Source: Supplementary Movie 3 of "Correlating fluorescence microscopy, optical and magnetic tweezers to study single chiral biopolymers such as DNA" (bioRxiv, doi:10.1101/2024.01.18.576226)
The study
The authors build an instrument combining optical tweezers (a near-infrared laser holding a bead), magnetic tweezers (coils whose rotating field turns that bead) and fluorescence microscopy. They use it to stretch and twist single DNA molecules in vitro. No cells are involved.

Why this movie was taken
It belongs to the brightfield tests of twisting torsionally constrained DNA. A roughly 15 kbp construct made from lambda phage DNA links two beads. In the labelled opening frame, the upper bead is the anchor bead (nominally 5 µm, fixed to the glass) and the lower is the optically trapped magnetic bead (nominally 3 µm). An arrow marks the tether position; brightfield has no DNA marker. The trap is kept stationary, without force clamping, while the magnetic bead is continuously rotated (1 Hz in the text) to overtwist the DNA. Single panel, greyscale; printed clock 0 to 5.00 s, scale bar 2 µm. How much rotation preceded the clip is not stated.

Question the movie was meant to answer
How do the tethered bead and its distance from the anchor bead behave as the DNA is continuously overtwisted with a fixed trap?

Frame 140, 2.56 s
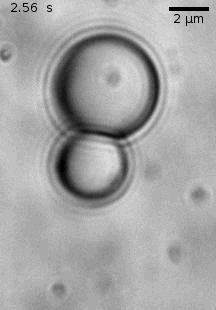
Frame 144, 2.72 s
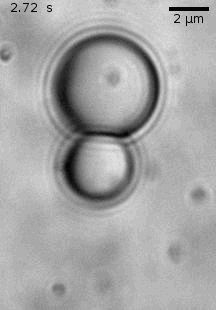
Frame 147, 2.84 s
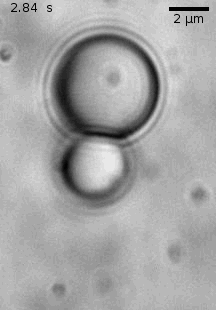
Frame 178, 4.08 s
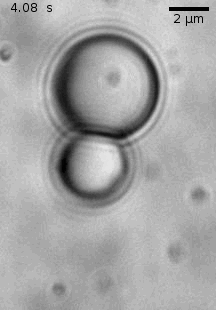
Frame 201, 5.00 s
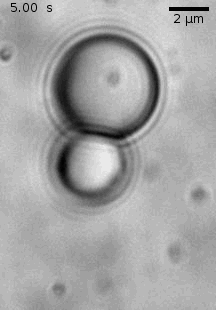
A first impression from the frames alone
At contact the bead may trace a one-way closed loop rather than rock back and forth. Seen: the stroke toward the side of the kymograph line happens while the bead is most blurred and bright-centred (about 2.84, 3.32, 3.80, 4.28 and 4.76 s). The opposite, slower stroke happens while its rim is sharp (for example 2.68-2.72, 3.16 and 3.60 s). The two strokes therefore pass through similar sideways positions at different focal heights, which is hysteresis and not simple rocking. Inference: the bead goes around a small loop in the plane across the tether axis, as expected if it is swung or rolled around an off-axis attachment by a field rotating about that axis. This goes further than the notes, which called it rocking. Tilt-dependent optics could mimic part of the focus change.

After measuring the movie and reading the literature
Pulled-in bead loops through focus each turn
After twisted DNA pulled one magnetic bead against its anchor bead, its sideways position and apparent focus traced a loop in the same sense about twice a second in all five cycles filmed, but a similar loop was already there in the trap, so it is probably ordinary off-centre turning, and true height was never measured.

What could not be tested comes first. This clip has no height calibration, no field record and no field reversal, and no surface mark could be followed through a whole turn. The finding is therefore a loop in the image of one bead in one event; its mechanism is inferred.

A magnetic bead was turned to overtwist a DNA molecule, which pulled it from the laser trap onto its anchor bead. There it kept moving, about 0.45 µm sideways every 0.48 s. The first reader suspected a one-way loop because the two strokes pass at different focus. That is correct in the pixels: the signed loop between sideways position and centre brightness has one sense in 5 of 5 cycles, and at matched positions the leftward stroke is 14-22 grey levels brighter in 4 of 4 later cycles. The leftward stroke is faster, but artificially smearing the slow-stroke frames does not reproduce the centre or bottom-rim difference in any of 4 pairs. Much of the focus change still follows position directly (r = -0.71).

The loop is not created by contact. The trapped bead already shows one, in the same sense and at the same period, in 4 of 4 cycles and with four position measures, though two of those are poor. Its sideways amplitude is about a quarter of that after contact. The trapped focus signal is nearly pure once-per-period, as an off-centre orbit predicts. An eccentric rotation about the tether direction, widened when the trap no longer holds the bead, is the best explanation.

Three measurements count against a clean orbit. After contact the focus signal carries a large second harmonic. The spacing of the beads does not resolve height. And in Movie 4 a turning trapped bead gives one-sense loops in 18 of 18 windows, yet mainly at the third harmonic, which points to an uneven bead changing appearance as it turns. The nearly still third panel gives mixed signs, so the test does not produce a sense by itself. Uneven appearance may thus supply part of the loop here too.

The text gives 1 Hz; a field near 2 Hz in this clip is inferred from Movie 4. If it was 1 Hz, blocked rocking twice per turn regains weight.

The passages and figures examined (Figures 1 and 3, Supplementary Fig. 5) do not report the loop. Off-centre circling of tethered magnetic beads is known (PMC3411724). What is left is the setting: one bead, seen through focus, still looping against its anchor. It is a caution for such instruments and says little about DNA.

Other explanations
Rotation-dependent appearance of an uneven bead, with little height change: about 27%. For: Movie 4 gives one-sign loops in 18 of 18 windows with a third-harmonic signal that an orbit does not explain; this bead shows a left nub and a lower-right flattened edge at different phases; the paper's detector sees one dip per turn from a bead made asymmetric with 40 nm beads (Supplementary Fig. 5; Methods). Against: the rightward-to-leftward change appears in centre and whole bottom rim together, and the trapped signal is nearly pure first harmonic. The sideways swing after contact, about 0.45 µm, is too large to be only this.
Stick-slip or blocked rocking at contact, possibly twice per field turn: about 10%. For: faster leftward stroke and long left dwell, large second harmonic after contact, 1 Hz in the text. Against: the 0.48 s loop was already present in the trap.
Motion blur: excluded as main cause, contributes to left-rim and fringe proxies.
In-line rocking with the same focus on both strokes: excluded as an image description in 4 of 4 cycles.
Drift or lamp change: excluded; background s.d. 0.3 and anchor centre steady to 0.1-0.3 px.

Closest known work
PMC3411724 (opened in passages), nearest: DNA-tethered magnetic beads in a rotating field circle their off-centre attachment point once per field turn, and with tether misalignment trace a bicircular Limaçon with a twice-per-turn part. Same: one-way closed orbit of a driven tethered bead; the second harmonic seen here after contact resembles its bicircular case but has no shown common cause. Differs: vertical tether, orbit in the image plane, no optical trap, no second bead. Left as new: only the setting, one bead seen through focus and still looping while against an anchor bead.
PMC12895231 (opened in passages): off-centre attachment is frequent and couples bead rotation to position noise; no driven loop at contact in the passages read.
PMC4264372 (not opened, abstract only): asynchronous magnetic bead rotation, bears on the slip rival.
PMC9321327 (not opened, abstract only): snowman-shaped magnetic bodies rolling in a rotating field.

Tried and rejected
Inter-bead distance as a height measure: too noisy and defocus-dependent. Mirror tracker: jumps between solutions, so only its sign is quoted. Ring fit in the trap: residual 3.6 px, sign only. Rim-to-rim width: the right-rim branch switches. Fringe contrast (7.0 against 5.5-6.0): no longer relied on, because blur changes it too. Motion blur as the cause: failed. Loop starting at contact: rejected, present in 4 of 4 trapped cycles. Movie 4 as clean support for an orbit: rejected, its signal is mainly third harmonic.

